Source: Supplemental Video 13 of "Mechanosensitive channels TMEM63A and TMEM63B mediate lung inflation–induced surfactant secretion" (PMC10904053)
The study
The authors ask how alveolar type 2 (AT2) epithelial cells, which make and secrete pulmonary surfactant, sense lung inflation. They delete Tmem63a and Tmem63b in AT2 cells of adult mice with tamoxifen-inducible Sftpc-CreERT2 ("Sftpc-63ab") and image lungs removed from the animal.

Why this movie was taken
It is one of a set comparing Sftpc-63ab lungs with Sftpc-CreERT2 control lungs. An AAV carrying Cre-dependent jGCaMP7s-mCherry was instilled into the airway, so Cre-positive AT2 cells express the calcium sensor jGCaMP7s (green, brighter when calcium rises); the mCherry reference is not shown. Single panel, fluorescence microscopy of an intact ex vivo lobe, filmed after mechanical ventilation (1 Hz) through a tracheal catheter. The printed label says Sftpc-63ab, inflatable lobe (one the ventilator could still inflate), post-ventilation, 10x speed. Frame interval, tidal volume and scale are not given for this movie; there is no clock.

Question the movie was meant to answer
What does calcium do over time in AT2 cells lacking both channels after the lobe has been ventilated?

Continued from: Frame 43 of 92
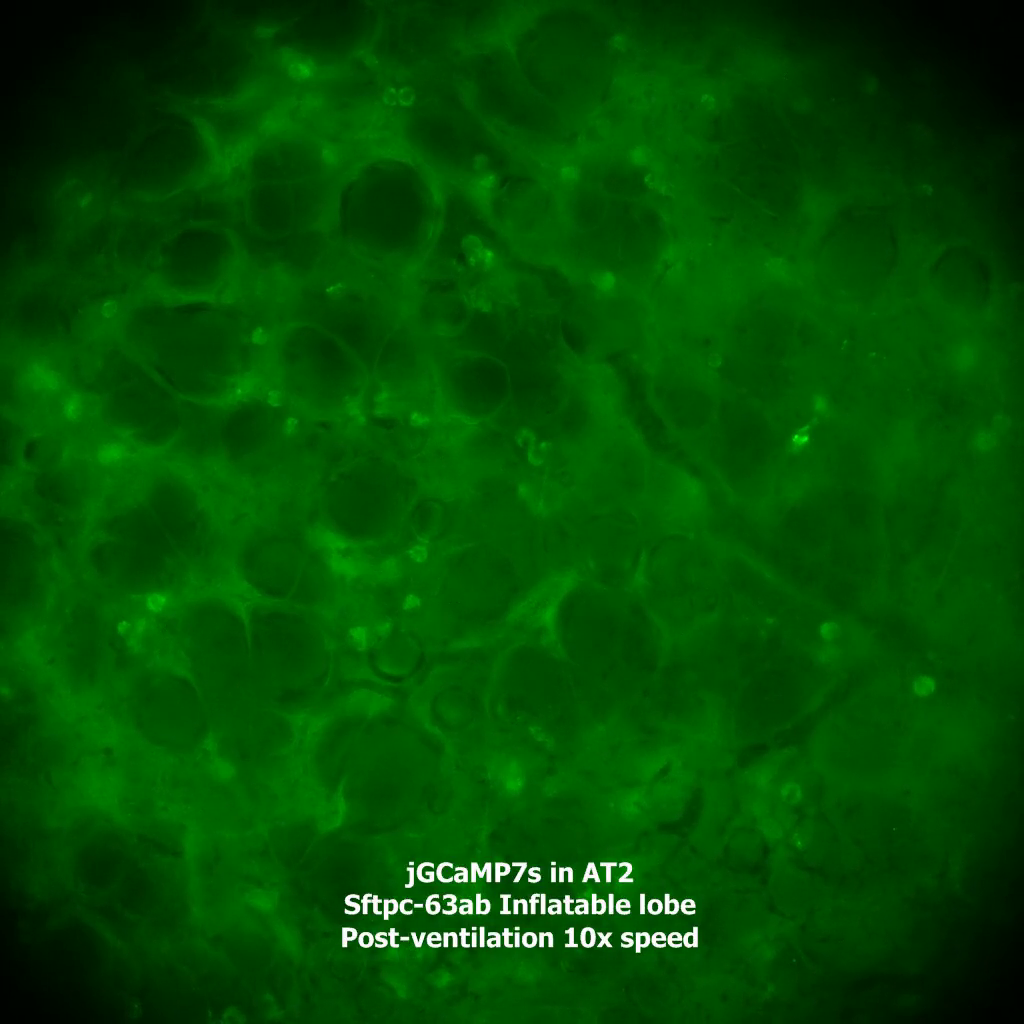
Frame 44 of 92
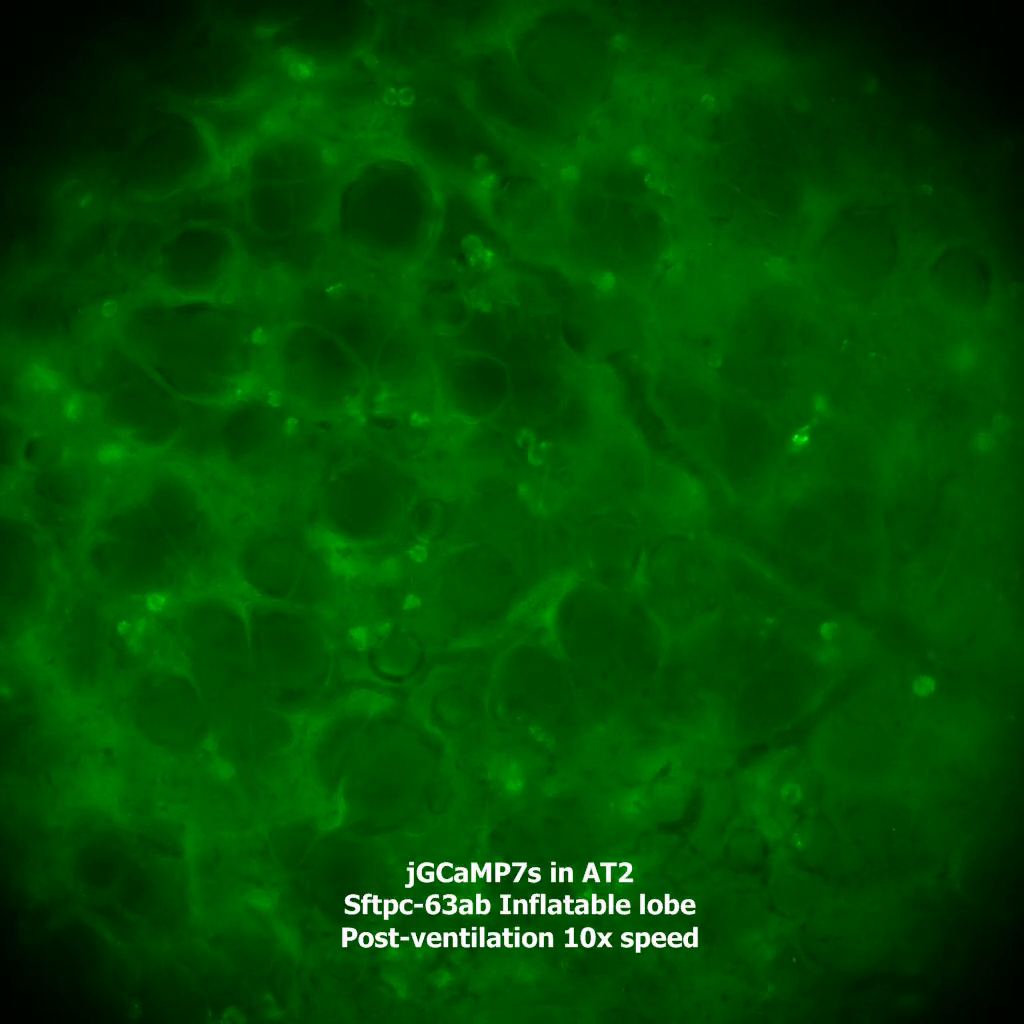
The AT2 cells do not visibly change their calcium over this single step. The cells beside the small rimmed airspace and the bright cell in the septum below keep their signal and outlines, and the neighbouring airspaces keep their shape, so neither a transient nor a new stretch is apparent.

The sensor links this silence to the deletion only indirectly. Because jGCaMP7s needs Cre, a cell that expresses it has had Cre activity, but that does not prove that the same cell lost every copy of Tmem63a and Tmem63b, or that channel protein made earlier is gone. Some of the rounder bright bodies could also be autofluorescent alveolar macrophages, which would stay steady whatever AT2 calcium did. The quiet therefore remains consistent with channel loss, but this step does not strengthen that case.

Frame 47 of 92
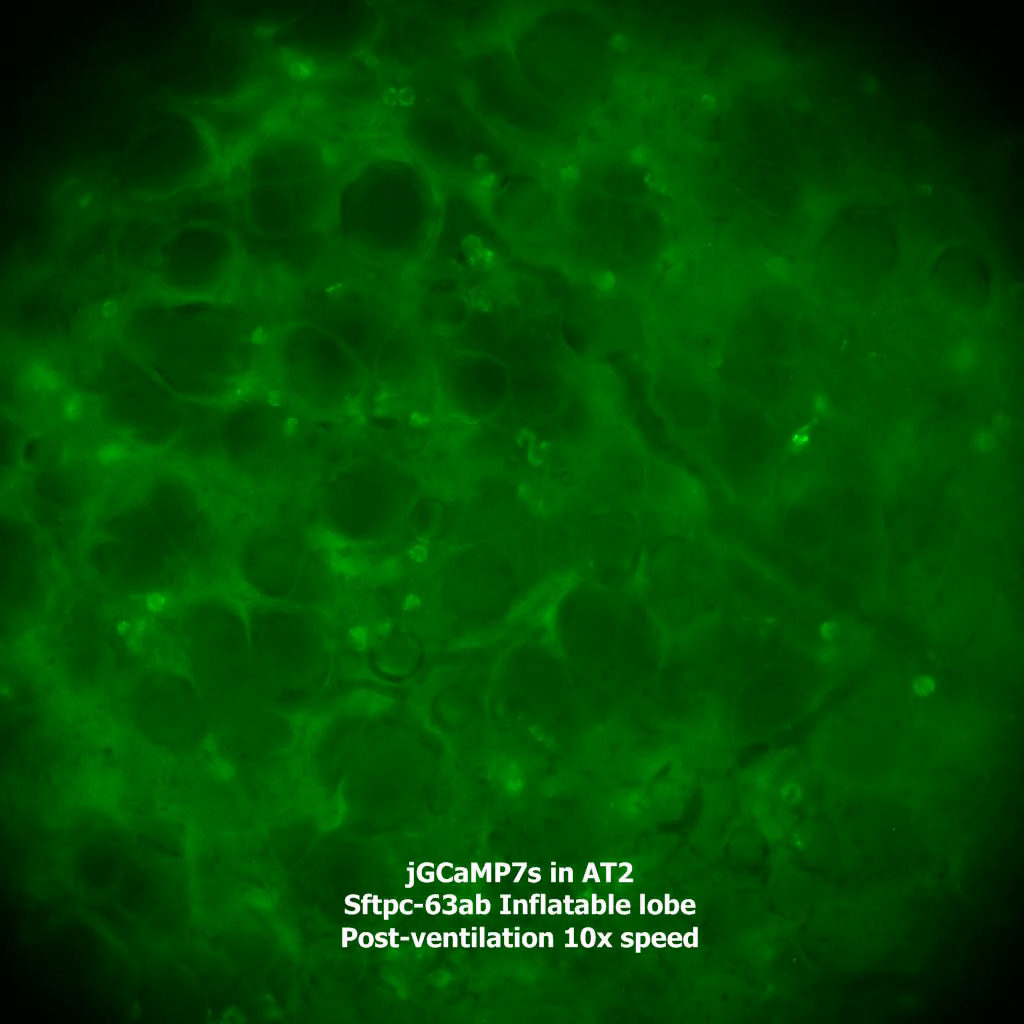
The AT2 cells stay at a steady calcium level over these three steps. The cells around the small rimmed airspace, the bright cell in the septum below it and the isolated cells in the sparser region all keep their signal, and none begins a rise. The septa and airspaces also hold their shape.

Because this lobe could still be inflated, the quiet is unlikely to come from air failing to reach it during ventilation, although how far each alveolus stretched is unknown. Nor do the open airspaces show that the cells are still secreting: surfactant already lining the alveoli can lower surface tension for some time, and trapped air can also hold them open. Stable alveoli and silent AT2 cells can therefore coexist even if loss of TMEM63A/B has impaired new release. That is a guess, since this movie measures neither surfactant nor secretion.

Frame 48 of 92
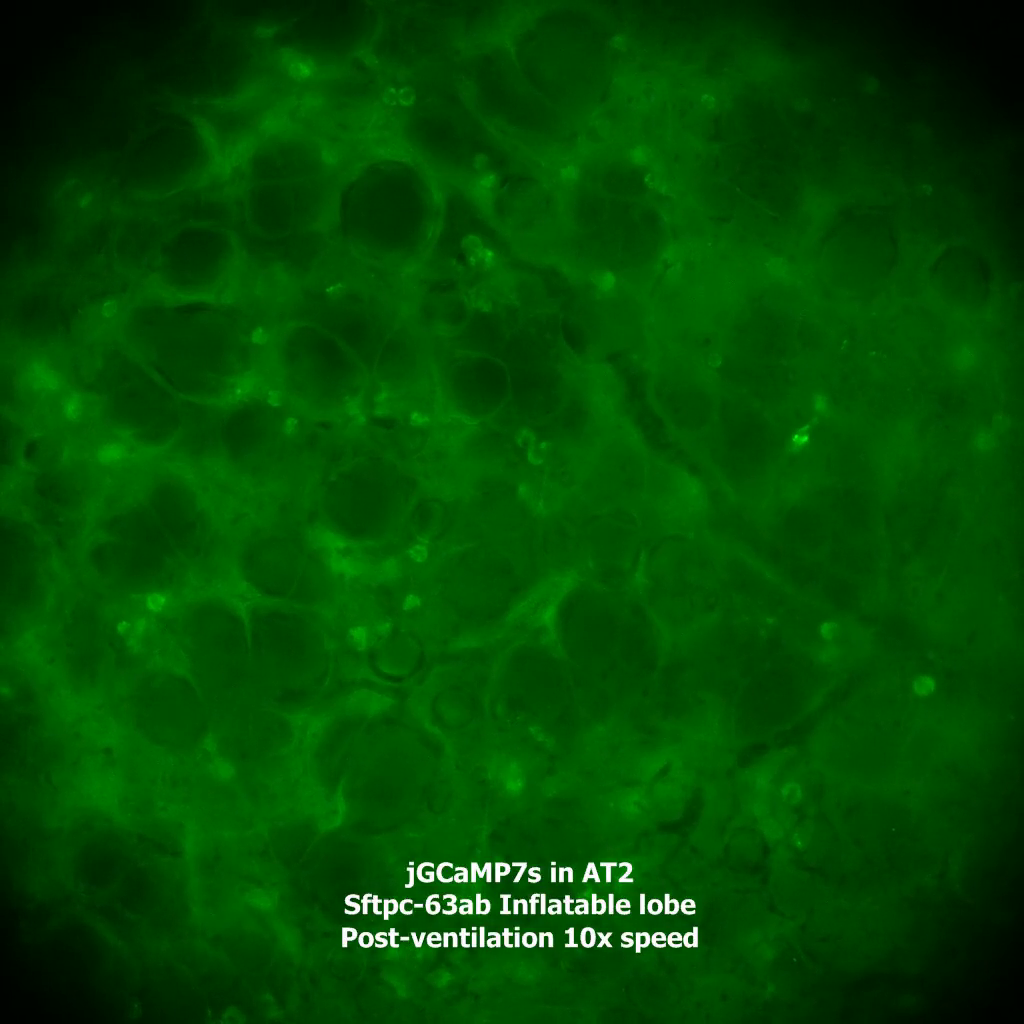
The AT2 cells do not visibly change their calcium over this single step. The curled group in the central septum, the clustered cells near the large dark airspace and the cells along the neighbouring walls keep their signal and outlines. The septa and the dark elongated gap, possibly a small vessel, also hold their position, so no new stretch is apparent.

The deletion is aimed at AT2 cells, so neighbouring AT1 and endothelial cells should largely keep their own mechanosensors. In other lung preparations, stretched AT1 cells can raise AT2 calcium by releasing ATP or through gap junctions. The continued quiet suggests that no such outside signal is driving large AT2 rises at this moment, but with the alveoli static there may be nothing to trigger one. This step therefore does not separate a lost AT2 sensor from a resting lung.

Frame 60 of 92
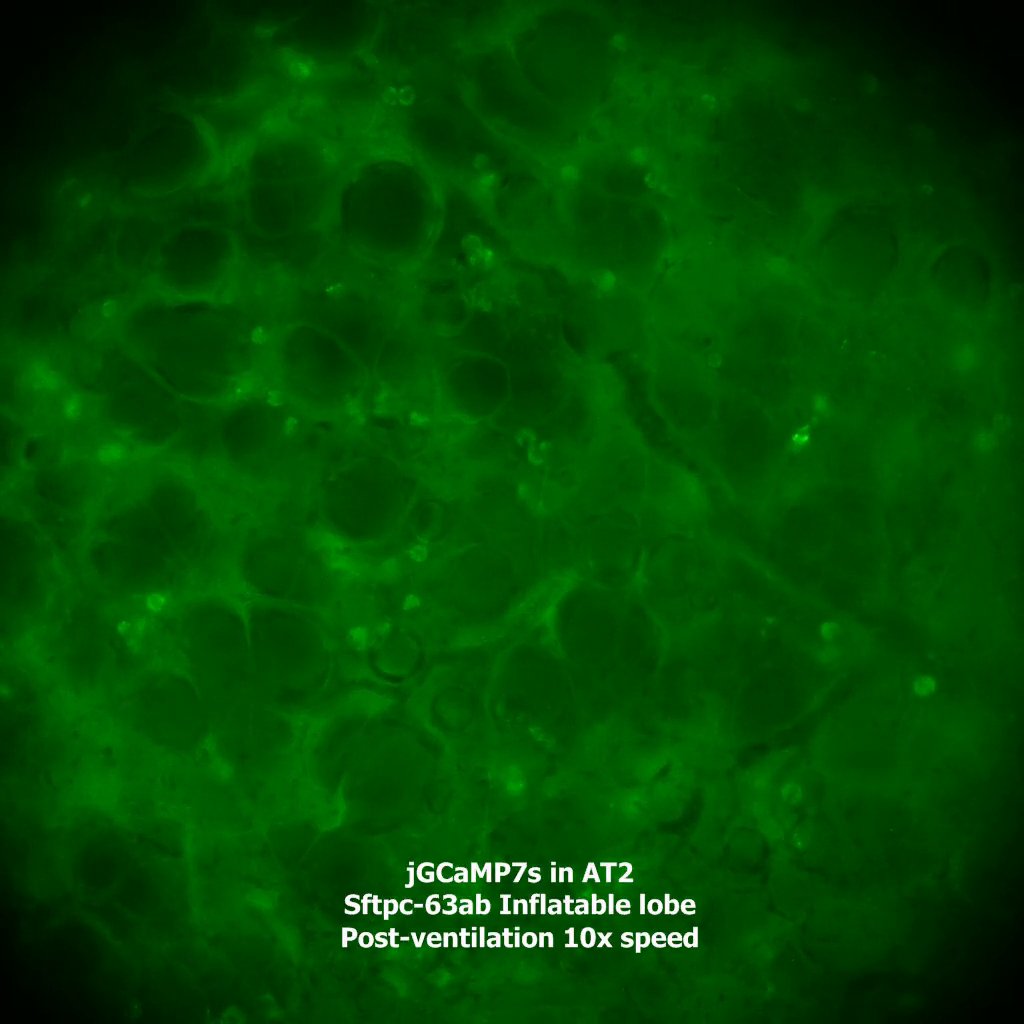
The AT2 cells show no calcium transient over these twelve frames. The curled group in the central septum, the cells beside the small rimmed airspace and the bright isolated cells show no rise and fall, and the slight overall dimming is again shared with the septa. Most alveoli keep their size, but two round airspaces, one beside the central septum and one bordering the fork-shaped septum, lose more of their edges, which may be fluid movement, slow settling or a focus shift rather than a new stretch.

The number of cells now matters more than the silence of any one. Unsynchronised cells that each fired occasionally would probably have produced at least one visible flash among these many bright bodies by now, unless their pauses are very long or many of them are not sensor-expressing AT2 cells. A cell brightening by about a tenth would have stood out. Large spontaneous or after-ventilation transients are therefore probably rare in this lobe. That fits loss of TMEM63A/B-dependent entry more comfortably than a chance pause in active cells, but AT2 cells with both channels might also be quiet in a static lung.

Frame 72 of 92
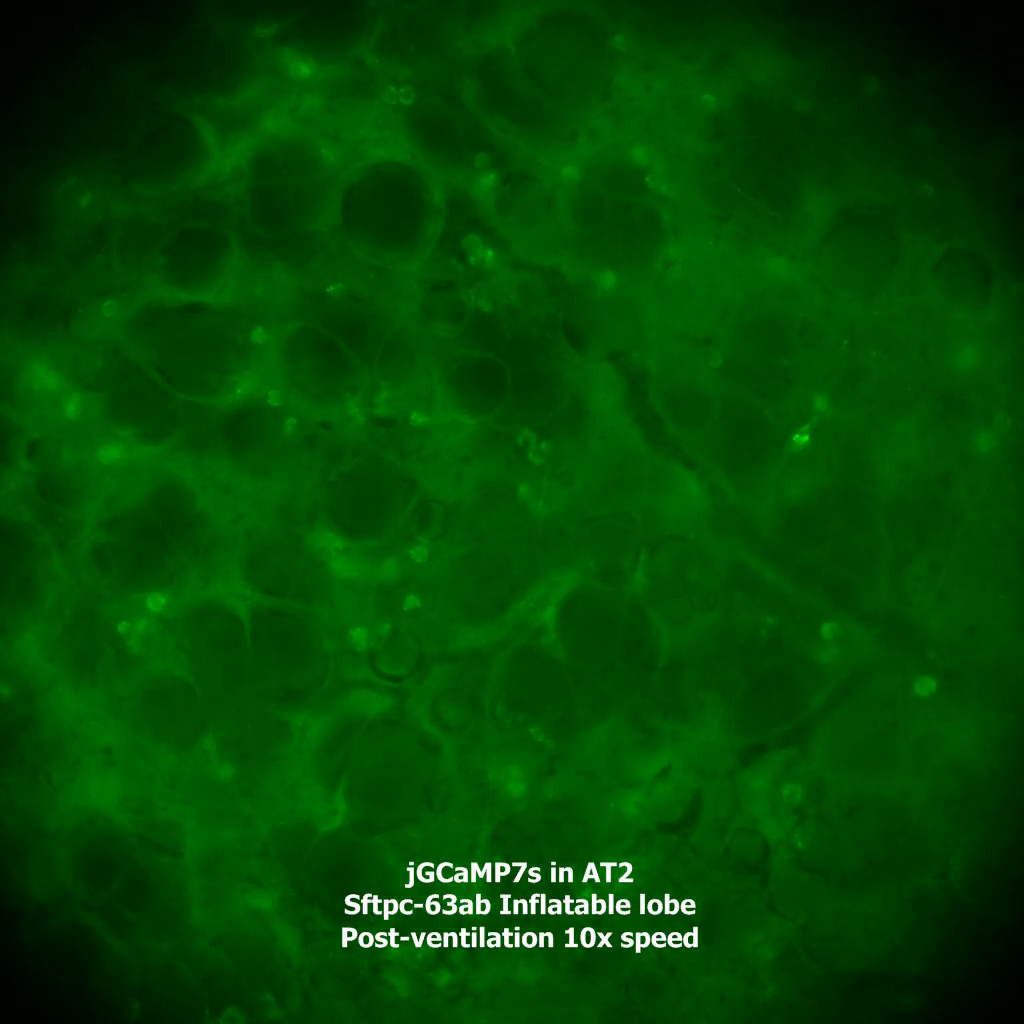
The AT2 cells show no calcium transient over these twelve frames. The ring-shaped cells at the septal junction, the cells beside the small rimmed airspace and the isolated bright cells do not flash, and most of the slight dimming is shared with the septa. The cells do not fade equally, however: the bright cell below and beside the largest lower airspace loses more of its signal than the round isolated cell and grows more diffuse. Calcium falling in that cell is possible, but drift out of focus explains the blur as well. No new stretch is visible in the airspaces.

The dim cells are now the more telling ones. jGCaMP7s binds calcium tightly, so a cell with high resting calcium may have a partly filled sensor and little room to brighten, whereas a cell with low calcium should light up clearly. None does, which makes sensor saturation an unlikely explanation for silence across the whole group, although some dim cells may simply carry too little sensor. The quiet still fits loss of TMEM63A/B, but a response confined to ventilation itself could have ended before filming began.

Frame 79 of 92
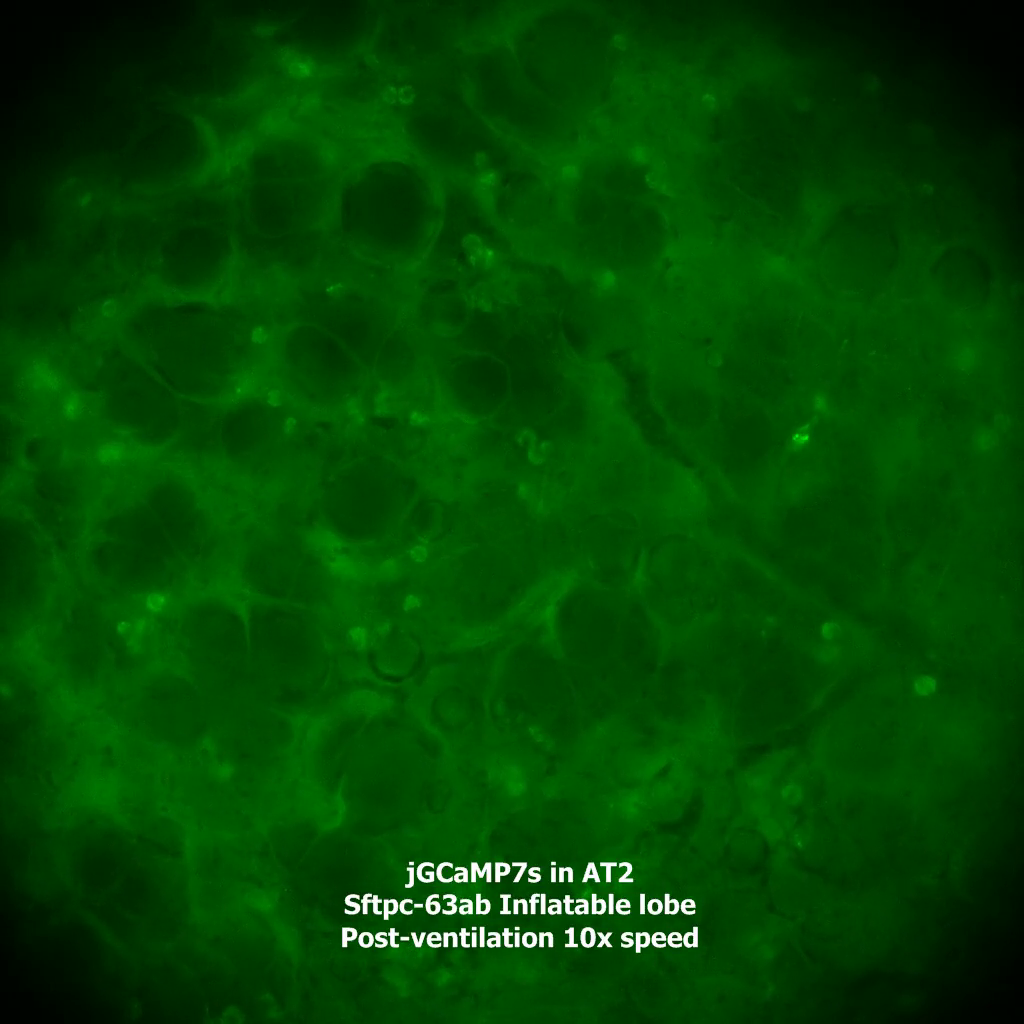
The AT2 cells stay at a steady calcium level over these seven frames. The curled group in the central septum, the cells beside the small rimmed airspace and the isolated bright cells keep their signal, and no dim cell lights up. A ring-shaped cell in the sparser region softens slightly, but nearby tissue softens too, so this is probably a focus shift rather than falling calcium. The alveoli do not collapse or visibly re-expand.

AT2 cells probably have other calcium entry routes; Piezo1 and TRPV4, for example, carry stretch-evoked calcium in other lung cells. The quiet shows that no remaining route is driving large, visible calcium rises after ventilation here. It does not show that such routes are absent, since without fresh stretch they may simply be closed. The record remains compatible with loss of TMEM63A/B, but this interval adds mainly duration to that case.

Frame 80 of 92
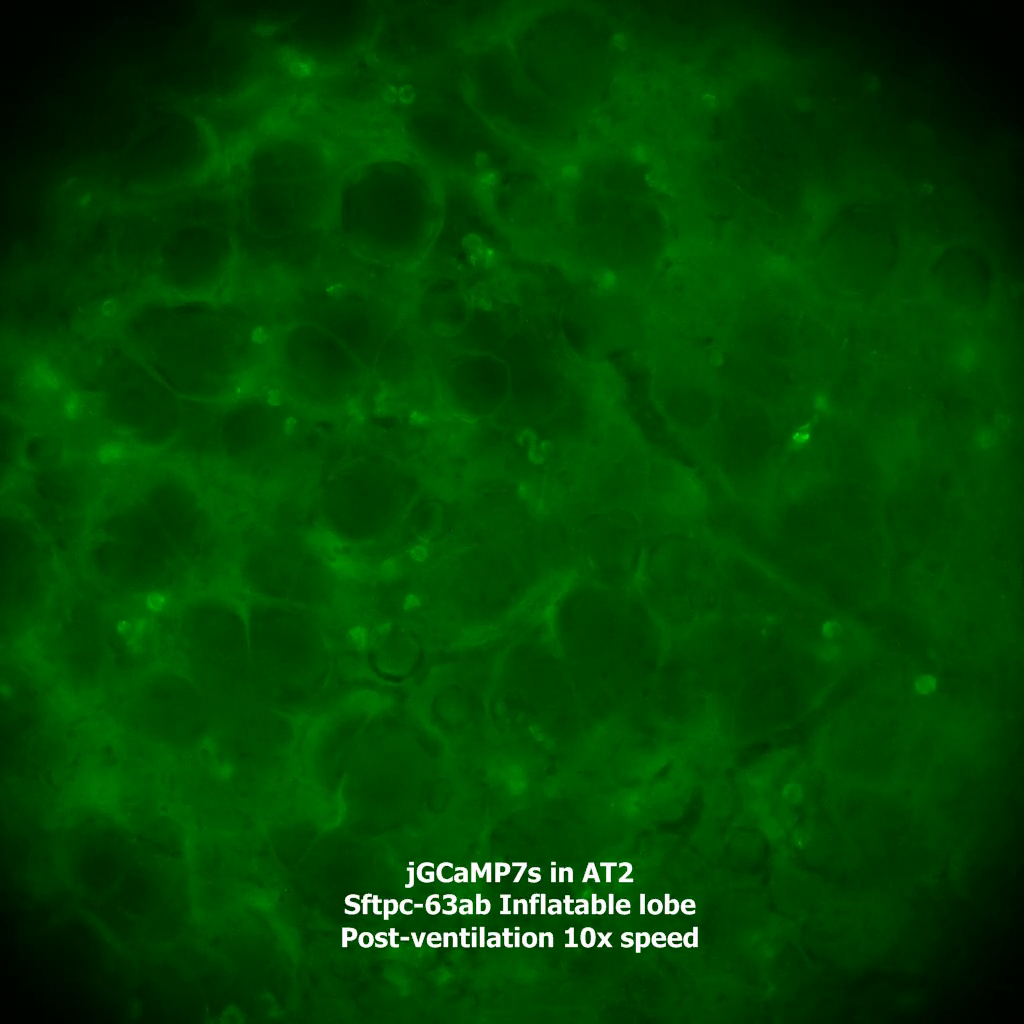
The AT2 cells show no calcium response over this single step. In the sparser region, the paired bright bodies, the crescent-shaped cell and the rounder isolated cell keep their signal, and no dim neighbour lights up. The round cell looks slightly more filled, but its total signal hardly changes, and fine detail in septal fibres and other cells is redrawn at the same moment across the field. A change in image rendering or focus explains this better than a calcium rise.

The lobe may be settling very slightly as its elastic fibres relax after ventilation, but the airspaces do not visibly change size. Any such movement would load the septal cells far less than a breath, so their silence is not a test of stretch sensing. The step remains compatible with loss of TMEM63A/B without strengthening that case.

